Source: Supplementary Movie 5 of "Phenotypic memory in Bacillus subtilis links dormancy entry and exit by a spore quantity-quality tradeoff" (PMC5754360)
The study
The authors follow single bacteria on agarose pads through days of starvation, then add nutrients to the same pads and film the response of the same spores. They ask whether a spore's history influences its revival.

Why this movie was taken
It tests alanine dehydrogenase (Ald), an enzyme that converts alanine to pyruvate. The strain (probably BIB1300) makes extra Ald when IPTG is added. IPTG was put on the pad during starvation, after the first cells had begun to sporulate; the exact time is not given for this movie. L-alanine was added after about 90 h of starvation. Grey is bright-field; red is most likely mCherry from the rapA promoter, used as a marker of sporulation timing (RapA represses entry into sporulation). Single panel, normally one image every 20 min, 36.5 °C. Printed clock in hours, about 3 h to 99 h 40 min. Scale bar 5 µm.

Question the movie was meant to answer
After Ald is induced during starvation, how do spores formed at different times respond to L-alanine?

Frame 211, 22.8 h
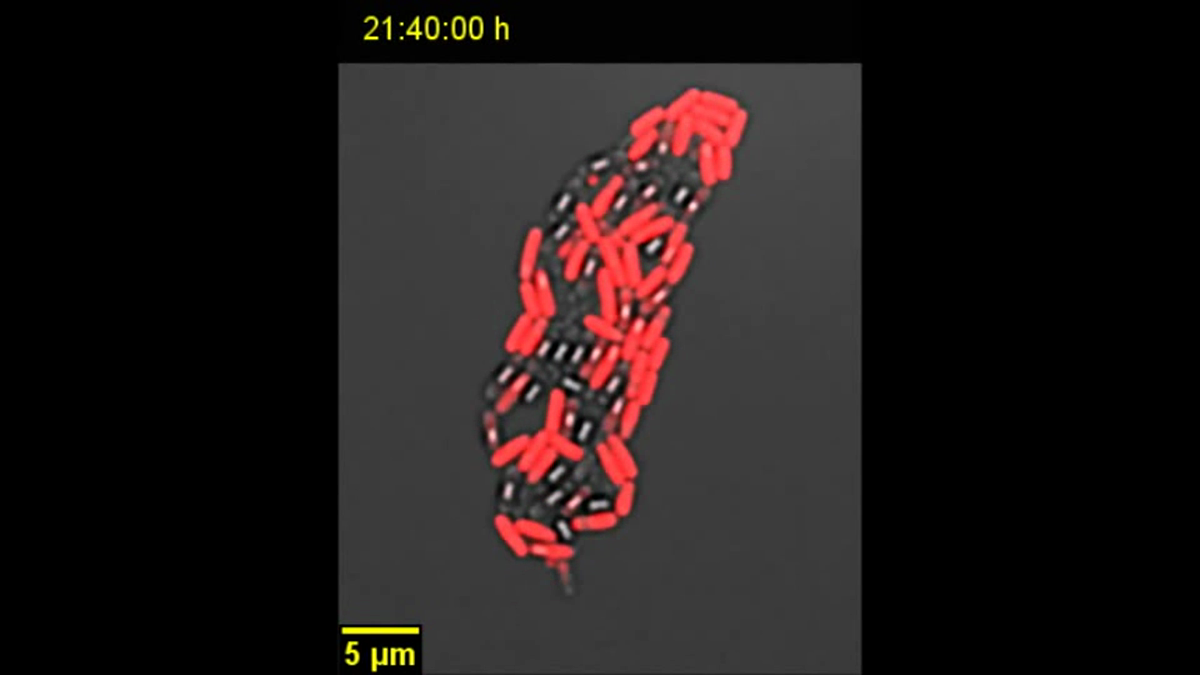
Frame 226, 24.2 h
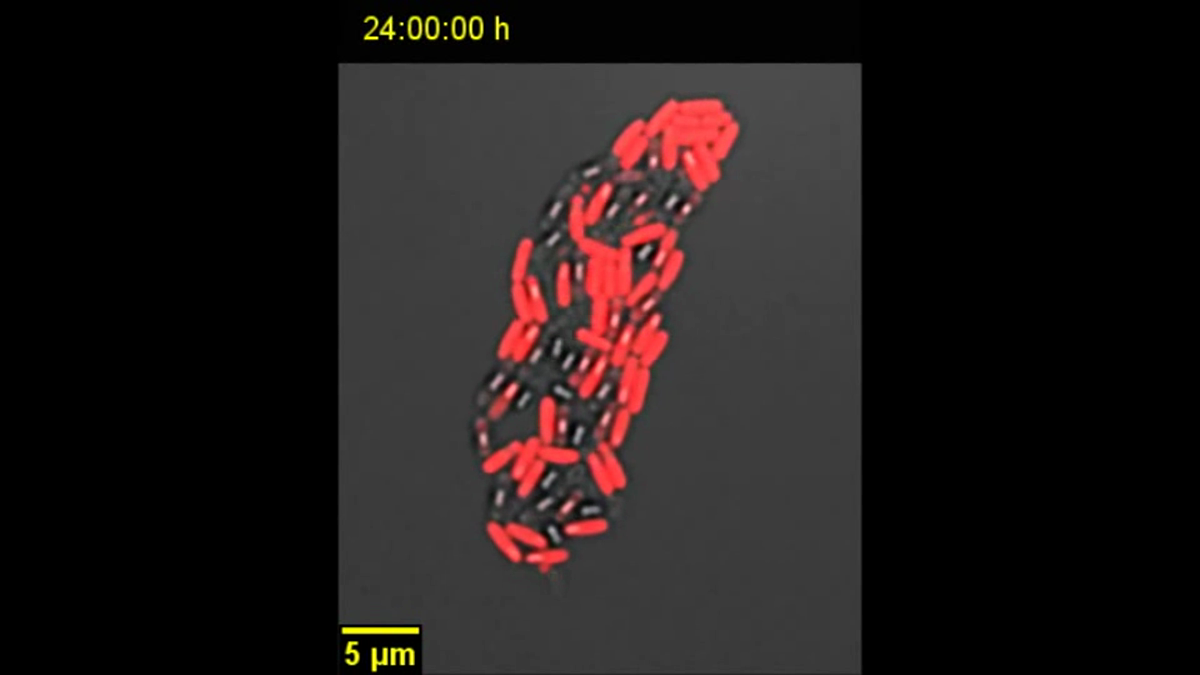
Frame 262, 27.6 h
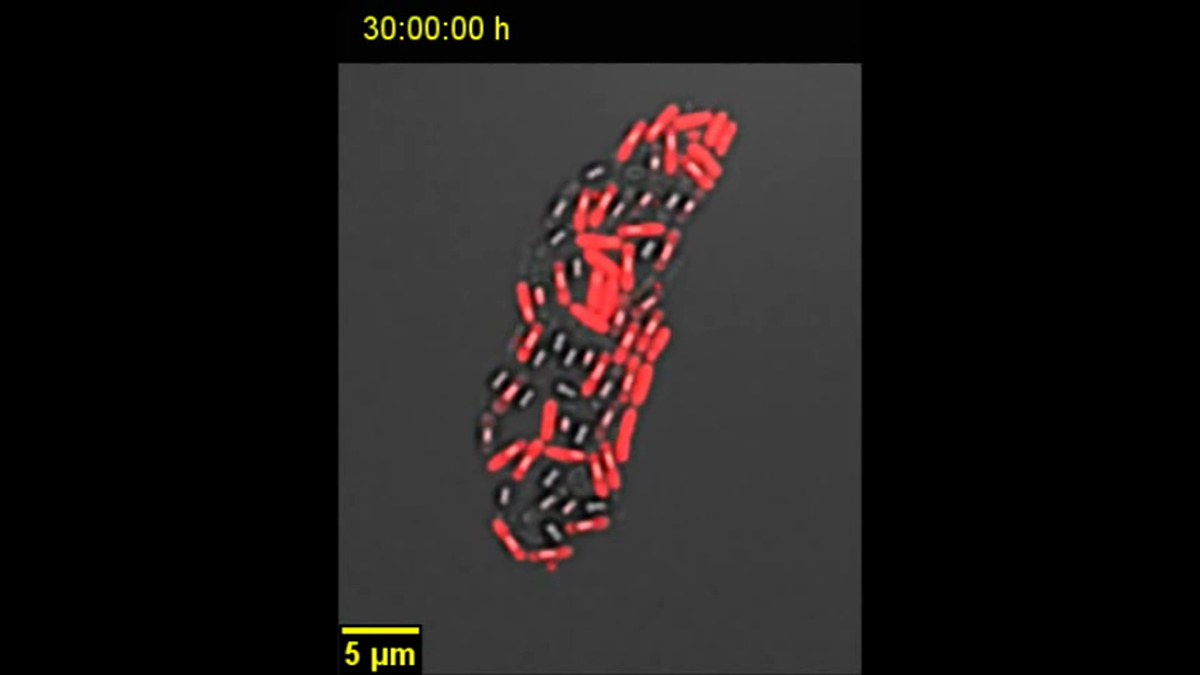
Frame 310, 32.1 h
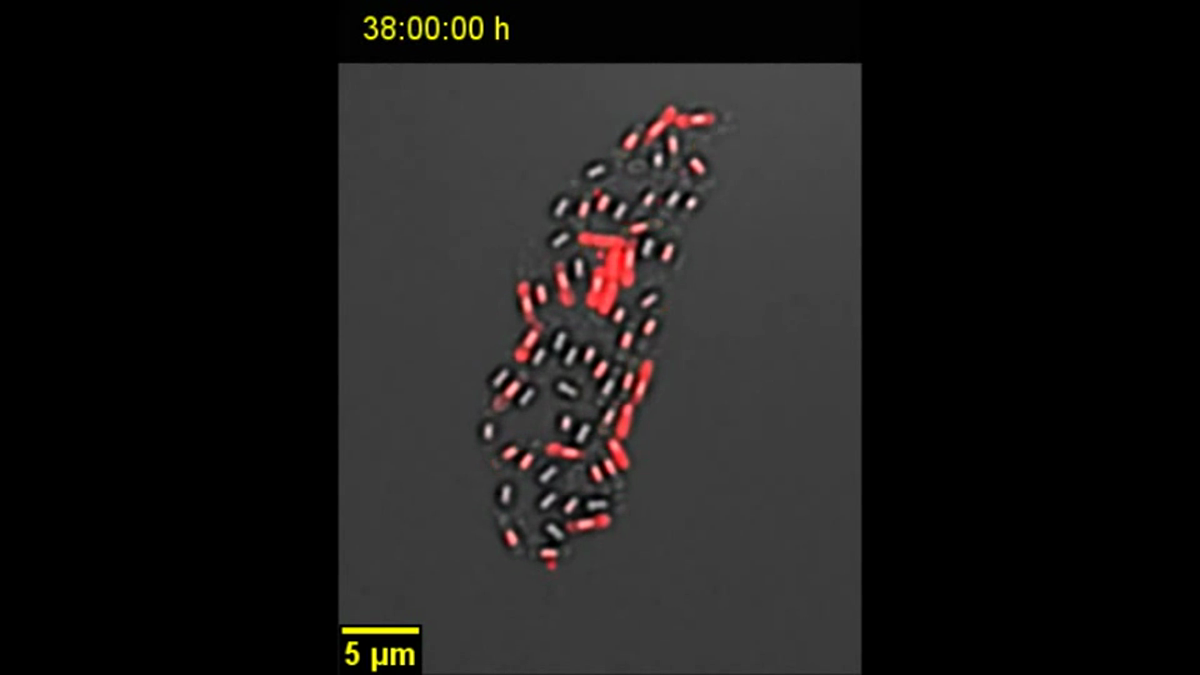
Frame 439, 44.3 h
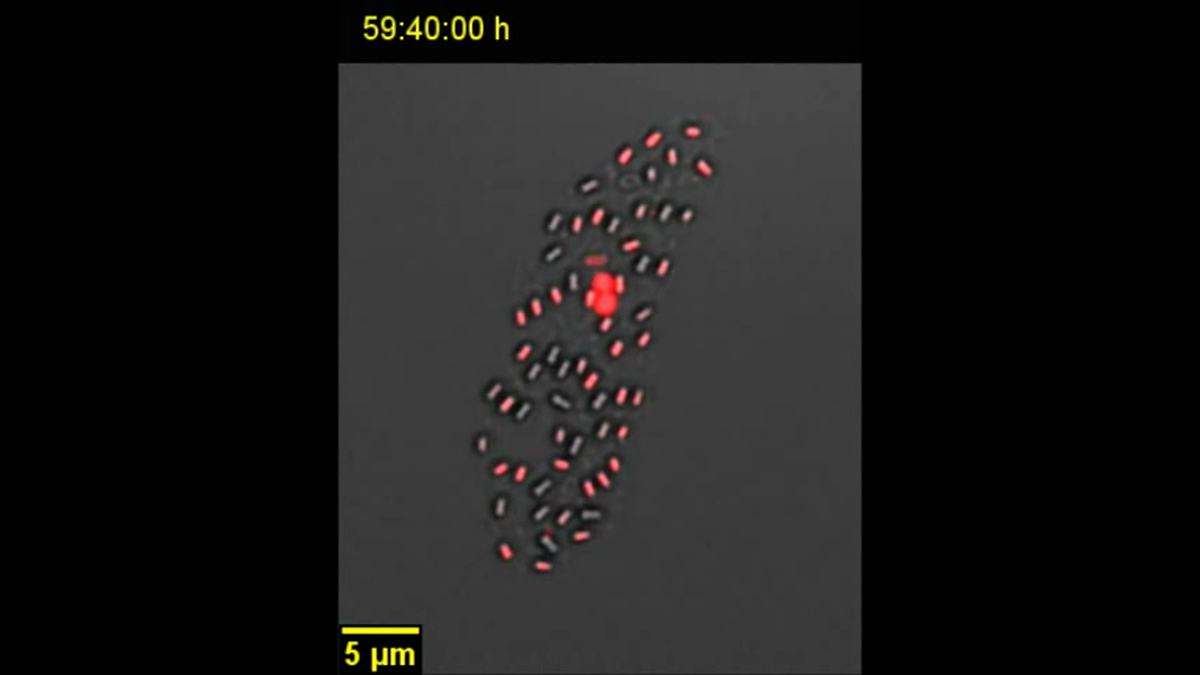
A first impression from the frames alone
One second-wave forespore seems to lose refractility and become an empty oval long before alanine. Seen: at 19:40-21:40 two pale, faintly mCherry-positive forespores lie close together below the upper tip. At 24:00 one is still compact, but beside it lies only a dim, non-refractile labelled smear. By 30:00 an empty spore-sized oval outline sits next to the surviving spore and persists for more than 50 h. Inference: the oval may be the shell of a forespore that failed, germinated or lysed within hours of becoming refractile. If so, the earlier statement that no spore revived before alanine needs one exception. Spore formation would then have a late failure point, possibly around IPTG addition, when the cortex or dipicolinate store was incomplete. Identity across the sparse frames is not certain; the oval could instead be a mother-cell or coat ghost.

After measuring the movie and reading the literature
A developing spore dims and empties before alanine
One young bacterial spore that had already turned bright lost its brightness within 20 minutes, kept some red content for about two more hours, and then became a hollow shell almost three days before any nutrient was given; a few similar losses occur in colonies that received no inducer.

What cannot be tested comes first: these files hold no coat, membrane or dipicolinate signal, so why the spore failed, and whether the shell is truly its coat, stays open.

A sporulating bacterium builds its spore inside a mother cell, and once the spore turns bright it is usually taken as safe. The first reader suspected one exception. Looking at every 20-minute image, it is real: 1 of about 66 bright spores in this movie.

Below the upper tip a forespore brightens at about 18:00-18:40. From 19:40 to 22:20 it is 85-95% as bright as four neighbours; at 22:40 it is 28% and it never recovers. The 22:40 image is out of focus for every spore, but the others return to normal in the next image. For two more hours a dim, pale-red body fills the site; the red is lost between 25:00 and 25:40. A hollow oval emerges there, is clear by 28:20, and remains after alanine without growing. The other forespore of the pair survives.

The oval is probably the shell of that forespore. Whether the spore germinated too early or burst cannot be decided. The red signal even seemed to rise before it vanished, which neither route simply predicts, but a saturated neighbour touches the body and spoils that measure.

IPTG is not needed. Movie 1, with neither the Ald construct nor an IPTG step, has two clear losses against about 100 bright spores. In the one measured, brightness falls from 107% to 52% of neighbours between 29:40 and 30:00 and a hollow oval results, with fluorescent mother-cell caps on both sides until about 41 h. Movie 7 has one case against about 84, where sporangium fluorescence fades together with brightness. Movie 2 has no clear case against about 78, only one or two tied to mother-cell lysis. So the losses need not share one mechanism. The search missed the known case here, so these counts are minima and cannot compare conditions. A second faint oval in this colony has no demonstrable bright precursor.

The source paper does not mention this in the passages read; Supplementary Figure 5 shows this colony and circles only outgrowing spores. Figure 9 and the other main figures were not opened. Premature germination during sporulation is known: mutants with faulty protective layers trigger GerA and give phase-dark, hollow spores (PMC5629000). What remains new is only the timing of rare losses in individual cells lacking such mutations: a new case of a known kind, of modest interest.

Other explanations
1. Rupture or lysis of the forespore without germination (about 40%). For: the body becomes a uniform smear about the length of the small sporangium, as if contents mixed. Against: in Movie 1 the dim forespore stays distinct between mother-cell caps for hours (1 tracked case). Not separable here.
2. The oval is a mother-cell or rod ghost (about 7%). For: a second, fainter outline lower in this colony has no traceable bright forespore, so ovals are not proof of a failed spore by themselves. Against: this one sits where the forespore was, followed frame by frame.
3. Focus, drift or tracking error (under 3%). Against: neighbours recover, the oval is seen for more than 60 h, the other forespore is followed separately.
4. IPTG or pad handling triggered it (about 7%). For: it happens about 1.5-3 h after the pause. Against: Movie 1 has no IPTG step and shows the same loss. Frequencies with and without IPTG were not measured.
5. True revival with outgrowth (about 5%). For: the body is longer than the forespore and its measured red rises. Against: length does not keep increasing, the red is contaminated, and it empties within 3 h.

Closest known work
PMC5629000 (PLoS Genet 2017; OPENED at the passages found): many mutations that impair the protective layers of the developing spore inappropriately trigger the receptor GerA, giving premature germination, phase-dark and hollow spores. Same: loss of the bright stage during sporulation, dark or hollow products. Differs: mutants, phase-contrast snapshots at 30 h. Left as new: only the timing, in single cells followed for days, of rare losses in strains not carrying such mutations; GerA was not tested here.
PMC5570633 (GerA triggers premature germination in response to morphological defects): known only through its citation in the paper above; NOT opened.
PMC13556211 (YpeB holds SleB inactive): abstract opening only; not opened.
From memory, a lead only: CmpA-based removal of sporulating cells with faulty envelopes; not returned by my search.

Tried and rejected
First brightness trace had wrong coordinates, replaced by a check. Two automatic searches for disappearing spores: the first was swamped by rods; the second found both clear Movie 1 cases but missed the known main-movie case, so it gives candidates, not rates, and its negatives do not count. Most of the 21 candidates inspected by eye were tracking breaks in surviving spores. A second faint oval in the main movie was traced back: no bright precursor could be shown. The apparent mCherry rise was rejected as evidence of synthesis because of the touching saturated rod. IPTG as a necessary cause was rejected because of Movie 1.

